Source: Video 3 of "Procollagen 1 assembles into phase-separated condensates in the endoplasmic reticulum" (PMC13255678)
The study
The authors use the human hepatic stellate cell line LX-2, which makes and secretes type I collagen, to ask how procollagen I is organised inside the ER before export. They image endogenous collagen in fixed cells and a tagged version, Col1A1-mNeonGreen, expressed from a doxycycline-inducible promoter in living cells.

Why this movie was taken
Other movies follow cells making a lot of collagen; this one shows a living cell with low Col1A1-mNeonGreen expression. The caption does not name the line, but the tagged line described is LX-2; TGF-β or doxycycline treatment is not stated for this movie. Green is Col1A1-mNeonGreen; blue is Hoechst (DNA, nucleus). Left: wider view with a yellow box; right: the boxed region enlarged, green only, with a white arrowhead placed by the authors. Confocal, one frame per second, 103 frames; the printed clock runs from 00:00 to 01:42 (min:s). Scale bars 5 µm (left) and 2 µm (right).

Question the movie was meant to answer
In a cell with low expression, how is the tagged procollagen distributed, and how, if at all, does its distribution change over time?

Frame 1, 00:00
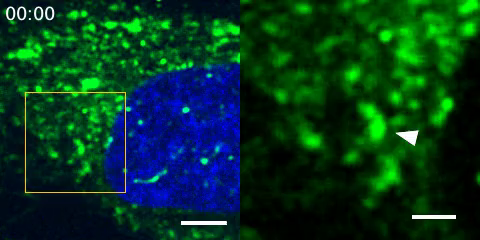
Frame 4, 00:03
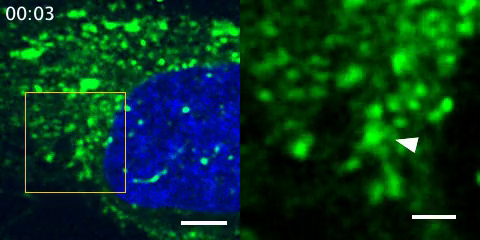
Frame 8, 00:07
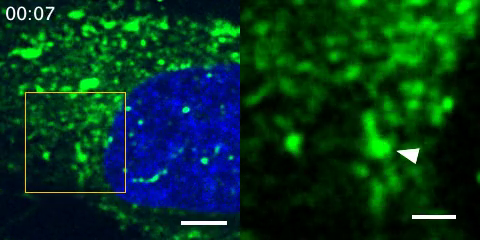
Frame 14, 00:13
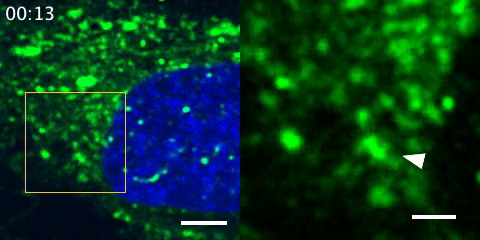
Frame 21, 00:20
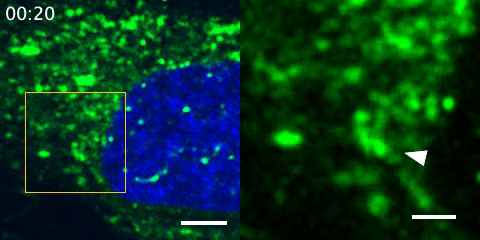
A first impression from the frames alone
A fixed set of procollagen structures stays put while the nucleus slides past. Seen: the round nuclear-edge focus, several foci and a curved streak of roughly 3-4 µm over the nucleus barely move, while the nucleus and cytoplasmic pools drift by about 1 µm and nearby pools reshape every second. Small foci beside the streak also line up in a string. Inference: these structures are not carried by the nuclear envelope and may not be in the mobile ER. The streak and beaded line could be early extracellular fibrils or matrix on the substrate, cargo held at basal contact sites, or stuck debris. If extracellular, a low-expressing cell already has deposited tagged collagen beside its intracellular pools.

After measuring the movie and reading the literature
Collagen specks stay put as nucleus slides past
In one low-expressing living cell, most of the tagged-collagen dots seen over the nucleus, and one short curved streak, keep nearly fixed positions while the nucleus slides about one micrometre past them, which best fits bits of already-secreted collagen beside the cell, although nobody has tested whether they are outside it.

What cannot be tested here comes first: no z-stack, membrane marker, surface label, bleaching or untagged control shows whether these objects lie outside the cell. What is seen is a clear difference in motion, in one cell of Video 3 and at one of two nuclei in Video 5.

In Video 3 the nucleus moves about 1.06 µm. Choosing foci from the first frames only, to avoid favouring persistent ones, 23 of 32 over the nucleus are found again at the static position, and 3 of 32 where nuclear carriage would put them. Chance gives 0.9 on average and at most 4. In the boxed cytoplasm only 1 of 25 remains. The whole pattern agrees: over the nucleus it correlates at 0.91 after 95 s in the foci frame and -0.19 in the nuclear frame, while boxed pools fall to 0.09 by 30 s. The main set is therefore neither carried by the nucleus nor part of the rapidly reshaping pools.

The first reader was right that most objects barely move. Two corrections: 9 of 32 foci are not refound as static, and the streak, about 4 µm long, bends; its left end shifts 0.38 µm. The beaded line is only suggestive.

In Video 5, one nucleus repeats the result (13 of 18 static, 1 moving with it) and the high-expressing neighbour does not (4 of 27). Videos 1, 2 and 4 lack a nuclear stain. So the pattern holds at 2 of 3 nuclei, and no wider claim is made.

The best explanation, inferred at about 70%, is short deposited fibrils and puncta. The source reports extracellular fibrils of this tagged collagen (Fig. S1F) and surface collagen without TGF-β (Fig. 1F). PMC12012225, the nearest paper opened, filmed tagged collagen fibrils beneath cells, flexing over minutes. PMC12595305 places tagged fibrils on the basal surface, sometimes pulled by migrating cells. The matching 3 µm 'worms' are known only second-hand.

Evidence against includes the negative nucleus, rods in Video 5 that shift or cannot be matched, and an empty dark corner in Video 3. Intracellular cargo held at basal sites (about 17%) and debris (about 12%) remain open; raised red signal at some Video 5 foci keeps the latter alive.

The passages read describe Video 3 only as ER patches that fuse and divide. What is left as new is a measurement: static objects should be separated before counting mobile patches. The observation is real, the probable cause ordinary, the interest low.

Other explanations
1. Intracellular cargo held in ER or carriers at stable basal contact sites, about 17%. For: no test separates inside from outside; docked carriers pause about 33 s in PMC12012225; the dark corner lacks foci. Against: persistence for 102 s, and a continuous streak of about 4 µm, while boxed ER pools lose their pattern. 2. Autofluorescent or mNeonGreen-containing debris on the dish or cell, about 12%. For: debris would be static; red is raised at several static Video 5 foci (35.2 against local 11.5 at the brightest), which could also be bleed-through or video compression. Against: the bending fibre-like streak and no foci in the small dark corner. No untagged control is available. 3. Intranuclear or envelope-carried foci as the main set: rejected in Video 3 (3 of 32 fit nuclear motion, chance maximum 4; nuclear-frame correlation -0.19). 4. Focus, video or crosstalk artefact, about 1%: no exact repeated frames, no consistent Hoechst excess in six foci.

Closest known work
Nearest opened: PMC12012225 (passages). Same: tagged type I collagen, live, fibrils deposited beneath or close to cells, flexing over minutes, kinked or looped by the overlying cell. Differs: other cells, longer fibrils, Col1α2 tag, no nuclear-drift comparison in the passages read. Left as new: only the measurement that, in this LX-2 movie, static objects separate from the mobile pools and the nucleus. PMC12595305 (passages): Dendra2-tagged fibrils on the basal surface of NIH3T3 cells, loops pulled by migrating cells; hours-long imaging, onset about 36 h. PMC6759523 (passages): GFP-collagen fibrils with local motions from cell forces in bone cultures; tissue-level. PMC13255678 (source; passages and figures): extracellular tagged fibrils in fixed LX-2 cells. Not opened: PMC11984634 (Silverman et al.; unavailable), whose 3 µm collagen 'worms' under cells are known here only through PMC12012225; PMC8860094 (abstract opening only), tagged procollagen Iα1.

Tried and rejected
Against my reading: 9 of 32 foci over the Video 3 nucleus were not refound static; Video 5 left nucleus 4 of 27 static; Video 5 rods away from the cells shift or give no reliable match; right-nucleus foci (277,621) and (264,631) move 2.7-4.4 px; the dark corner has none. First focus selection used a persistence projection, which favours static objects; replaced by first-frame selection. Rejected: nuclear carriage of the main set; Hoechst crosstalk; exact repeated frames; a rigid streak. Cytoplasmic tracks jump between pools and were not used. Technical: a failed registration was redone and a missing track file regenerated.

